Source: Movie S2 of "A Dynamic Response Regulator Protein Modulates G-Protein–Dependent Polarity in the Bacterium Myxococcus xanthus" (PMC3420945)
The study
M. xanthus is a rod-shaped bacterium that glides over surfaces and can reverse direction when its two poles exchange roles. The authors study proteins involved in this polarity, including MglA (a small Ras-like G-protein), MglB (its GTPase-activating protein) and RomR (a response regulator), by deleting their genes singly or together and examining protein localization and motility.

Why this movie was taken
It is one of a set of live recordings of different deletion mutants, made to compare the motility of single cells on hard (1.5%) agar, where one of the two motility systems (A-motility) works and the other (S-motility) is inefficient. This one shows the mglB mutant. Single panel, transmitted light (probably phase contrast; not stated for the movie), no fluorescent marker described; the cell appears as a dark rod on a pale background. One frame every 30 s, about 20 min in total (40 frames). No scale bar or clock is visible in the frames supplied; scale not given.

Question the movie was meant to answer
How do cells lacking mglB behave on hard agar; do they move, how far, and in what directions over time?

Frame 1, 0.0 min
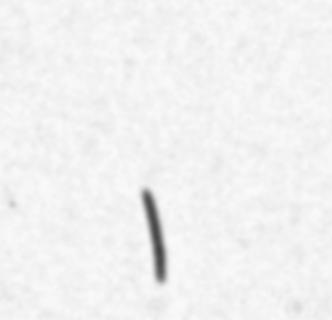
This is a single *Myxococcus xanthus* cell lying alone on hard agar, and its poles must settle which end leads before it can travel anywhere. In wild-type cells, other work shows that MglA bound to GTP gathers at the leading pole and switches on the motility machinery there. MglB, its GTPase-activating protein, sits mainly at the lagging pole and converts MglA to the inactive GDP form, so only one end is "front". RomR occupies both poles unequally and helps place MglA. A reversal, normally triggered by Frz chemosensory signalling, swaps these identities. On this firm surface, and with no neighbour in contact, movement should rely mostly on A-motility, in which envelope-spanning complexes grip the substrate and push the cell along its long axis; type IV pili, which drive S-motility, work poorly here.

This cell lacks MglB, so active MglA may persist at both poles. The movie asks whether it still moves and whether it can hold one direction.

For now the cell is an intact, slender, gently bent rod with no constriction suggesting division. The bend fits a flexible cell resting on the surface. Nothing in its shape identifies a leading pole, and one frame cannot show whether it is moving.

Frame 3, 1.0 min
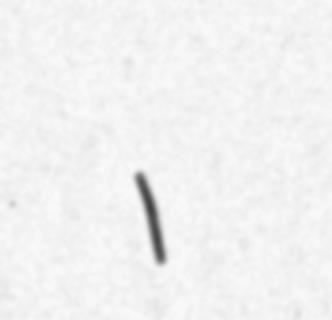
The cell is gliding along its long axis with one pole in front (call it pole A, the end nearer the middle of the field), so losing MglB has not stopped the motility machinery. Both poles advanced the same way, by about a fifth of a cell length over the minute, while a speck on the agar stayed put, which rules out drift and growth. Most of that advance came in the second half-minute.

The front of the cell also swung to one side, putting a new bend in the leading third, while the rear slid forward along the line the body had already occupied. This fits A-motility complexes gripping the substrate along the body as the flexible front sets the path.

For now, pole A is dominant. Without the GTPase-activating protein, both poles could hold active MglA, so the slow start may reflect competing pushes, though uneven adhesion would look the same. No reversal has occurred yet.

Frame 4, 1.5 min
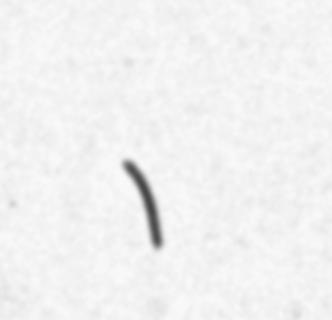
The cell keeps gliding with pole A in front. Both poles advanced by about a sixth of a cell length in this half-minute, matching the previous half-minute. For a typical 5 µm *M. xanthus* cell that is a little under 2 µm/min, close to the usual gliding speed of about 2 µm/min in other work (PMC10803039). A-motility is therefore probably working at close to full strength here, and only the first half-minute of the movie was slow.

The leading third has curved further to the same side, while the rear half slid along the track the body already occupied, with no sideways skid. This fits adhesion complexes spread along the body, each pushing lengthwise, with the front free to choose the path.

Pole A has stayed dominant for the observed 1.5 minutes. What gives it the lead without MglB is not visible here; in other work MglA and RomR both sit at the two poles of *mglB* mutants (PMC2907295). The time is too short to judge reversals.

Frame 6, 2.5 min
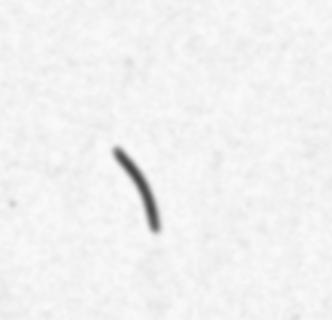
The cell still glides with pole A in front, but at about half its earlier pace. Both poles advanced a little under a tenth of a cell length in each half-minute, so it slowed to a steady crawl with no stall or reversal. The speed of this cell evidently varies while its direction holds.

Fewer engaged A-motility complexes, stickier agar or some force from complexes working the other way could each explain the slowing. The last is plausible if active MglA persists at both poles without MglB, but shape and speed alone cannot separate these.

The bend that was in the leading third now lies nearer mid-cell, while the front has straightened. The bend stayed nearly fixed on the agar as the body slid through it, which supports lengthwise propulsion along a path set by the front. Pole A has kept the lead for 2.5 minutes.

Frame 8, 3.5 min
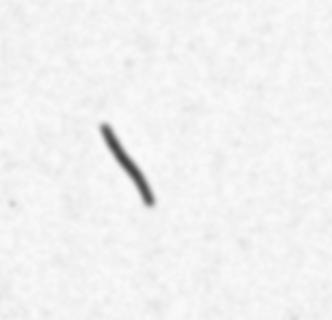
The cell keeps gliding with pole A in front and is picking up speed again. Both poles advanced by a little more than a tenth of a cell length in the first half-minute and by about a sixth in the second, still slightly below the fastest stretch so far. Recovery without any change of direction shows that the earlier slowing was not the prelude to a reversal. Changing grip on the agar, or a shifting balance between A-motility complexes, could explain it; the frames cannot tell which.

The front has now turned back the other way, giving the body a shallow S. The older bend has passed into the rear half while staying almost in place on the agar, so the rear still follows the track laid by the front. The flexible front probably changes heading as its contacts with the agar vary, so these small turns need not involve polarity. Pole A has led for 3.5 minutes, so at least over this time the cell can hold one polarity without MglB.

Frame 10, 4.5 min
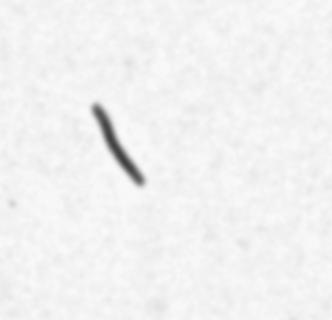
The cell still glides with pole A leading, so its polarity has now held for 4.5 minutes without MglB. Both poles advanced by about a seventh of a cell length in the first half-minute and a ninth in the second. The pickup in speed did not last, but A-motility remains engaged. The speed swings look more like fluctuating grip or numbers of active complexes than attempts to reverse, though opposing force from the rear cannot be excluded.

The front first turned further in its latest direction, then veered back, leaving a new bend behind it. That bend stayed almost fixed on the agar as the body moved through it, while the older rear bend disappeared as the tail slid past its site. The changing front therefore steers, and the body follows its track. Both turns occurred under the same leading pole, so changes in heading do not require MglA and its partners to switch poles.

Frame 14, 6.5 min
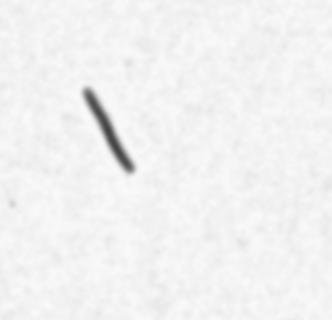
The cell has dropped into its slowest crawl so far and is close to a stall, but pole A still leads, now for 6.5 minutes. Both poles advanced by about a twentieth of a cell length per half-minute, less than half the preceding pace, and by only about a fiftieth in the last one. The total is near a sixth of a cell length, and no step went backward. The cell now lies about 1.2 lengths from where it started.

Such slowing suggests that fewer A-motility complexes are engaged, that the agar resists more, or that some complexes push the opposite way. The last possibility gains interest because, in other work, *mglB* mutants carry MglA at both poles and almost always reverse after travelling about one cell length, against about eight in wild type (PMC2907295). This cell has just gone that far. Its earlier slowing ended in recovery, however, so speed alone does not say whether it will switch.

The front held a steady heading while the body slid through the older bend, which now lies in the rear half and has flattened, leaving the cell nearly straight. Steering has quietened along with propulsion.

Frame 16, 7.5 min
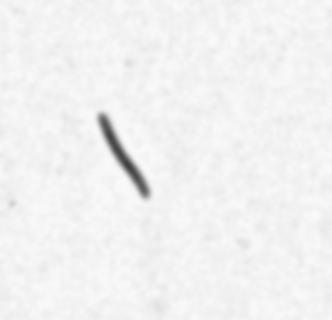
The cell has reversed: the former rear pole (pole B) now leads and pole A trails. Both poles moved back by about an eighth of a cell length in the first half-minute and nearly a fifth in the second, slightly faster than pole A's best step. The nearly straight body never folded, so the cell did not make a U-turn; its poles exchanged roles within about half a minute of the slow crawl.

Near-full thrust so soon after a near-stall suggests that most engaged A-motility complexes quickly came to push toward pole B. Without MglB, active MglA may already have been present there, so the new front might not have needed building from nothing; in other work MglA is bipolar in *mglB* mutants (PMC2907295), but it is not visible here. Elastic recoil from a snag is unlikely, since the cell has moved back by about 0.3 of its length and is speeding up.

Pole B is turning back along the line the body followed on the way out. The cell now shows the same shallow bends, in the same place on the agar, as at 4.0 minutes, so it is retracing its own track, perhaps along its slime.

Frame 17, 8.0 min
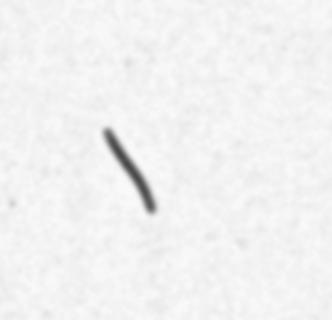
The reversal has become a committed run, with pole B leading at a full pace. Both poles moved by nearly a fifth of a cell length, matching the previous step, and the cell's length barely changed. The cell has come back by almost half a length, too far for elastic recoil. Either end can therefore drive this cell about equally well, which fits active MglA being available at both poles without MglB, although wild-type cells also glide well after reversing.

This steadiness argues against strong opposing force from pole A at this moment; it does not show where MglA is.

Pole B has turned further, so the bend behind it has become clearer. This bend lies where the outgoing body bent at about 3 to 3.5 minutes, and pole A follows along the same line. The leading end is thus probably following the existing track and not choosing a new heading, while thrust still runs lengthwise.

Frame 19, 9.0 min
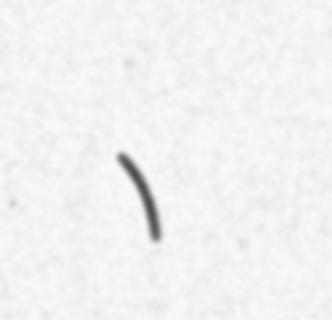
The cell is still gliding home with pole B in front, and its A-motility remains strong, though just below the recent peak. Both poles moved by about 0.15 of a cell length in each half-minute, about 0.3 in all. Thrust has now stayed high for roughly two minutes. The mutant can therefore sustain propulsion under the new polarity without MglB.

The S-shape has given way to a single smooth arc as trailing pole A slid past the last of the opposite bend. The cell now occupies the same place, in the same curved shape, as at 2.0 minutes, when it was gliding the other way. Its return has followed the outward track to within a small fraction of the cell's width, so the turns at the front probably reflect track-following. In other work *M. xanthus* cells tend to follow their own slime trails after reversing (PMC4550276); slime is not visible here. Thrust runs lengthwise with almost no sideways slip.

One reversal in 9 minutes does not by itself define the mutant's reversal rate.

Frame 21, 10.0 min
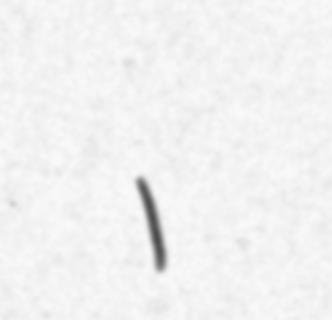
The cell keeps gliding back at the same brisk pace with pole B leading, so A-motility has pushed strongly this way for about three minutes without MglB. Both poles moved by about a sixth of a cell length in each half-minute. Pole B's run has almost cancelled pole A's: the cell lies only about 0.15 of a length from where it began, after travelling well over two lengths.

The body has straightened as pole A slid along the arc, and a small bend lies just behind the tip of pole B. The body lies on the track it occupied between 0.5 and 1.0 minutes, so the slight turns of the front again follow the old path and need no fresh steering.

Propulsion is thus intact, while progress is lost through the change of polarity. In other work *mglB* mutants glide at wild-type speed but reverse far more often (PMC2907295, PMC9481161), which this cell's behaviour so far resembles. A brief back-and-forth between frames remains possible, but steady steps leave little room for one.

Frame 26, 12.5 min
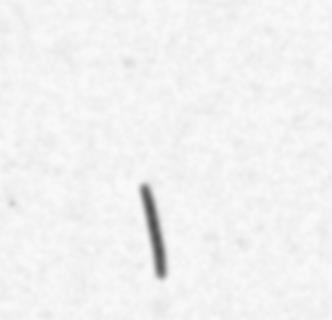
Pole B's run has broken down into near-stalling with small steps both ways, and the cell's polarity no longer looks secure. Pole B first led another advance of about a tenth of a cell length, bringing the cell almost to its starting place. The cell then edged back by about a fortieth of its length, moved on toward pole B by about a twentieth, paused at its original position, and edged back toward pole A by about a twentieth. Both poles shifted together while the agar background stayed put, so this was neither drift nor a change in length. The net gain toward pole B was about a tenth of a cell length in 2.5 minutes.

The last step may begin a second reversal, with pole A starting to lead again. Active MglA at both poles could engage opposing A-motility complexes and produce such wavering. A snagged cell recoiling elastically would look similar, so continued travel is needed to decide.

The stall comes after pole B's run covered about 1.2 cell lengths, almost exactly what pole A's run had covered. The small bend near pole B stayed nearly in place, so even these short steps ran lengthwise.

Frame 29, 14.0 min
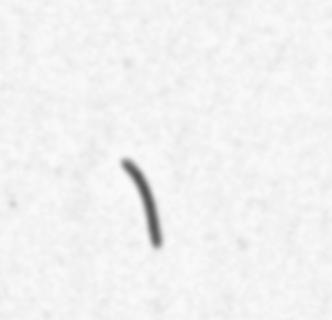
The cell has reversed a second time: pole A leads again and pole B trails. Both poles moved toward pole A by nearly a tenth of a cell length in the first half-minute, a little less in the second, then by almost a fifth in the third, as fast as any earlier step. The total, about a third of a cell length, is far more than elastic recoil from a snag should produce, so the backward step at 12.5 min was probably the start of this reversal.

The first switch reached near-full thrust within a minute, whereas this one took about two minutes of wavering and weak movement. Complexes pushing toward pole A may have won gradually over opposing ones, or more of them simply engaged. If MglA stays at both poles without MglB, pole A may already have been primed to lead, but this is not visible here.

Pole A has swung to one side, bending the body behind it as at 1.5 minutes and in the same place, so the cell is probably following its own track again. Its two reversals came about 1.2 lengths apart, much closer than the roughly eight lengths reported for wild type (PMC2907295).

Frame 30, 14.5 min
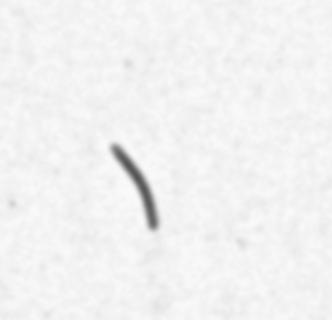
The second reversal has settled into a committed run, with pole A leading and A-motility pushing at full strength. Both poles moved by about a fifth of a cell length in this half-minute, matching the previous step and the best pace under pole B, while the cell's length stayed the same. Since it turned, the cell has travelled more than half its length this way, so elastic recoil is no longer a reasonable explanation.

Repeated switching has not worn down the motility machinery: each end still drives the cell equally fast without MglB. That fits active MglA being available at both poles, but wild-type cells also glide well after reversing, so speed alone does not show where MglA is.

Pole A has veered slightly back from its earlier turn, straightening the front. The bend stayed nearly fixed on the agar and now lies around mid-cell, while pole B slid along the body's track. The cell lies almost where it did at 2.5 minutes, with a similar bend, so the front is probably following the first outward track.

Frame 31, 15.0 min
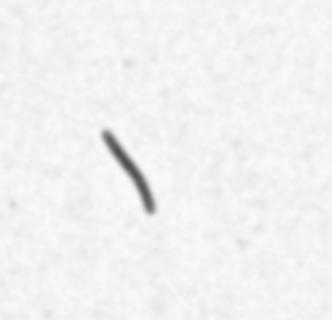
The cell is still running outward with pole A in front, and its A-motility remains near full strength. Both poles advanced by a little under a fifth of a cell length, close to the previous two steps, so fast thrust has now lasted about a minute and a half and the cell lies roughly three quarters of a length from its turning point. This steady pace contrasts with the wavering before the switch and suggests that most engaged complexes now push the same way. Pole A's lead seems secure for now, although active MglA lingering at pole B without MglB could still undo it.

The front has again veered slightly against the older bend, giving the body a shallow S. The older bend stayed nearly in place on the agar and now lies in the rear half, while pole B slid along the body's track. The same S formed at the same place between 3.0 and 3.5 minutes, so the front is probably guided by its earlier path.

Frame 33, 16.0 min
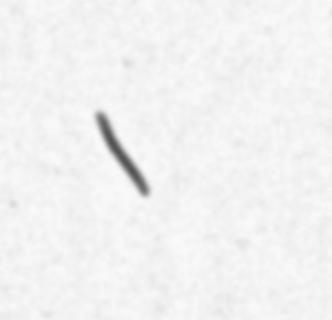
The cell keeps running with pole A in front, but its A-motility faltered and then largely recovered. Both poles advanced by only about a sixteenth of a cell length in the first half-minute, about a third of the preceding step, then by about a seventh in the second. The cell now lies nearly a full length from its last turning point. A similar dip at 2.0 to 2.5 minutes also recovered. Fewer engaged complexes, stickier agar or a brief counter-push from active MglA at pole B without MglB could each cause it. A short back-and-forth between frames could also look like a slow step. The recovery without a switch means that this dip did not lead straight to another reversal.

As speed returned, pole A turned, leaving a bend in the leading third. The older bend stayed nearly in place on the agar while pole B slid almost past it, so thrust remains lengthwise. The cell now matches its place and shape at 4.0 minutes, so the turn was probably another step along its old track.

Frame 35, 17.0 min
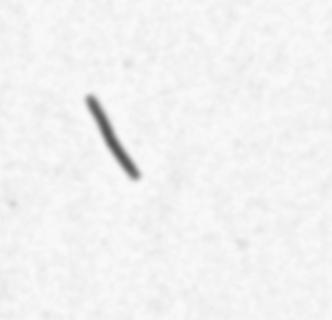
Pole A's second run continues, but thrust is easing again, so the recovery at 16 minutes did not return the cell to full speed. Both poles advanced by about an eighth of a cell length in the first half-minute and a little under a tenth in the second, roughly half the pace just after the reversal. The cell now lies almost 1.2 lengths from its last turning point, after some 5 minutes of travel this way, and close to where pole A's first run ended.

Fewer engaged A-motility complexes or stickier agar would suffice; a counter-push from active MglA at pole B is possible without MglB, but nothing here singles it out. Both earlier runs slowed before they reversed, yet two other dips recovered, so slowing alone does not decide whether another switch is coming.

Pole A veered slightly back from its last turn, then held nearly straight. The bend behind it stayed almost fixed on the agar and now lies near mid-cell, while pole B cleared the older bend. Propulsion has weakened but still runs lengthwise, without sideways slip.

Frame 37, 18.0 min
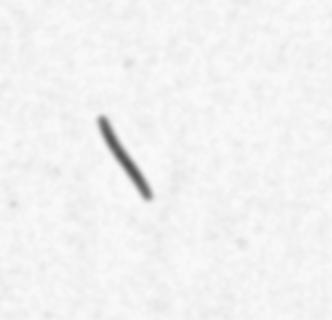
The cell has reversed a third time: pole B leads once more, and pole A's second run lasted about 5 minutes and just under 1.2 cell lengths. In the first half-minute both poles crept back by about a fiftieth of a cell length, a barely measurable step. In the second they moved by nearly a quarter, the fastest step so far. The slowing at 17 minutes therefore came just before a switch, as it did in both earlier runs.

This reversal reached full thrust within a minute, like the first and unlike the wavering second one. If active MglA stays at both poles without MglB, pole B could have been ready to push again, but MglA is not visible here.

The mid-cell bend stayed nearly fixed on the agar and now lies toward trailing pole A, while pole B turns along the line the body followed outward. The cell is probably retracing its own track, perhaps along its slime. Runs of about 1.2 lengths are close to the one cell length reported for *mglB* mutants and far below about eight in wild type (PMC2907295), though this is one cell.

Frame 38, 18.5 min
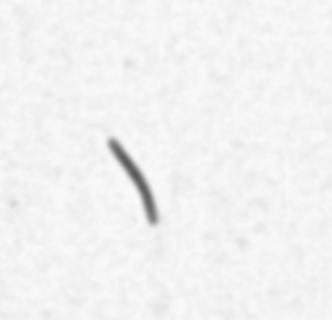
The third reversal has become a committed run, with pole B in front and A-motility pushing harder than at any time so far. Both poles advanced by a little over a quarter of a cell length while the agar background stayed put, slightly more than in the previous step. The two fast steps total about half a length, too far for elastic recoil, and have already undone nearly half of pole A's second run.

Such sustained thrust suggests that most engaged complexes now push toward pole B. If active MglA also remains at pole A without MglB, it is not holding the cell back noticeably.

The slight turn near pole B has become a clear bend in the leading half, nearly fixed on the agar, while pole A slid almost past the bend that lay toward the rear. The body lies on the same line it followed at 8.5 minutes, during pole B's first run, so the cell is probably still retracing its own track, perhaps guided by slime.

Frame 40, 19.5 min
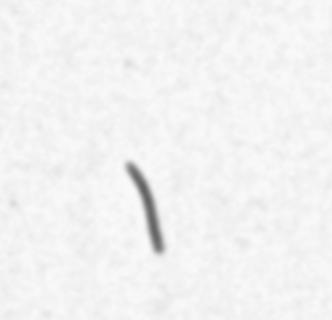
The cell is still gliding home with pole B in front, but its thrust is fading. Both poles advanced by about a fifth of a cell length in the first half-minute and only about an eighth in the second, about half the pace just after the switch. Fewer engaged A-motility complexes or stickier agar would suffice; growing counter-thrust from pole A is possible without MglB. Because similar slowing has preceded both recovery and reversal, this dip predicts neither.

The bend stayed nearly fixed on the agar and now lies in the rear half as pole A slides toward it, while the front has straightened. Thrust therefore remains lengthwise.

Pole B has now undone nearly three quarters of pole A's second run. Over 19.5 minutes the cell travelled about 4.5 lengths but lies only about a third of a length from its start. In this cell, losing MglB spared propulsion, while three reversals, each after about 1.2 lengths, cancelled most of the progress. That fits the frequent reversals reported for *mglB* mutants (PMC2907295, PMC9481161), but one cell cannot give a rate.

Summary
This *M. xanthus* cell glides on its own, probably by A-motility complexes pushing along its flexible body, and reverses when its poles exchange roles. In wild type, MglB inactivates MglA at the rear; here MglB is missing.

Pole A led away from the start until 6.5 min, slowing almost to a stall about 1.2 cell lengths out. The cell reversed between 6.5 and 7.0 min, and pole B drove it home at a steady pace. It reached its starting place at about 10.5 min, wavered with small steps both ways until about 12 min, then reversed again. Pole A led outward to almost 1.2 lengths at 17.0 min, slowing before the third reversal at about 17.0 to 17.5 min. Pole B then led homeward, with the fastest steps of the movie, until the end. The body never folded into a U-turn, and both poles always moved together along the same line. The first and third reversals reached high thrust within a minute; the second took about two minutes of wavering and weak movement. Molecular polarity was not visible.

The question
The cell moves well without MglB but repeatedly cancels its own progress. Its path totalled about 4.5 cell lengths, yet at 19.5 min it lay only about a third of a length from where it began. It shuttled out (6.5 min), back (about 11.5), out (17.0) and partly back (19.5), with three sustained reversals about 5 min and 1.2 lengths apart. In the sister movies, *romR* and *romR mglB* cells only rocked in place and *romR mglB mglA* cells did not move, so this shuttling is active gliding.

The answer is clear for this cell but partial for the mutant: one cell, no wild type and no protein marker. It agrees with other work, in which *mglB* mutants glide at wild-type speed with MglA at both poles and almost always reverse after about one cell length, against about eight in wild type (PMC2907295). Their frequent reversals leave little net movement (PMC9481161).

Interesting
1. Later runs retrace the first track to within a small fraction of the cell's width, so turns at the front after the first run are probably track-following. Cells are known to follow their own slime after reversing (PMC4550276), but slime is not visible here. I am confident of the overlap, less of the cause. Labelling slime, or comparing fresh and slime-coated agar, would test it.

2. The turning points nearly repeat, giving runs of about 1.2 lengths. A link to cell length has been suggested for *mglB* mutants: adhesions not released at the rear might trigger the switch (PMC2907295). A timer, agar features at the ends or chance are alternatives. Confidence is low with three reversals. Comparing run lengths in short and artificially elongated cells would separate distance from time and place. Frz also matters in other work: *frzE mglB* cells go 4 to 5 lengths before reversing (PMC2907295).

3. Propulsion weakened before every reversal, yet dips at 2.0 to 2.5 and 15.5 min recovered. Opposing complexes might compete before one pole wins, with recovered dips as failed switches; variable grip is an alternative. I am fairly sure of the slowing, unsure of the mechanism. Imaging fluorescent MglA, RomR and a motility-complex protein every few seconds would test it and catch hidden back-and-forth steps.

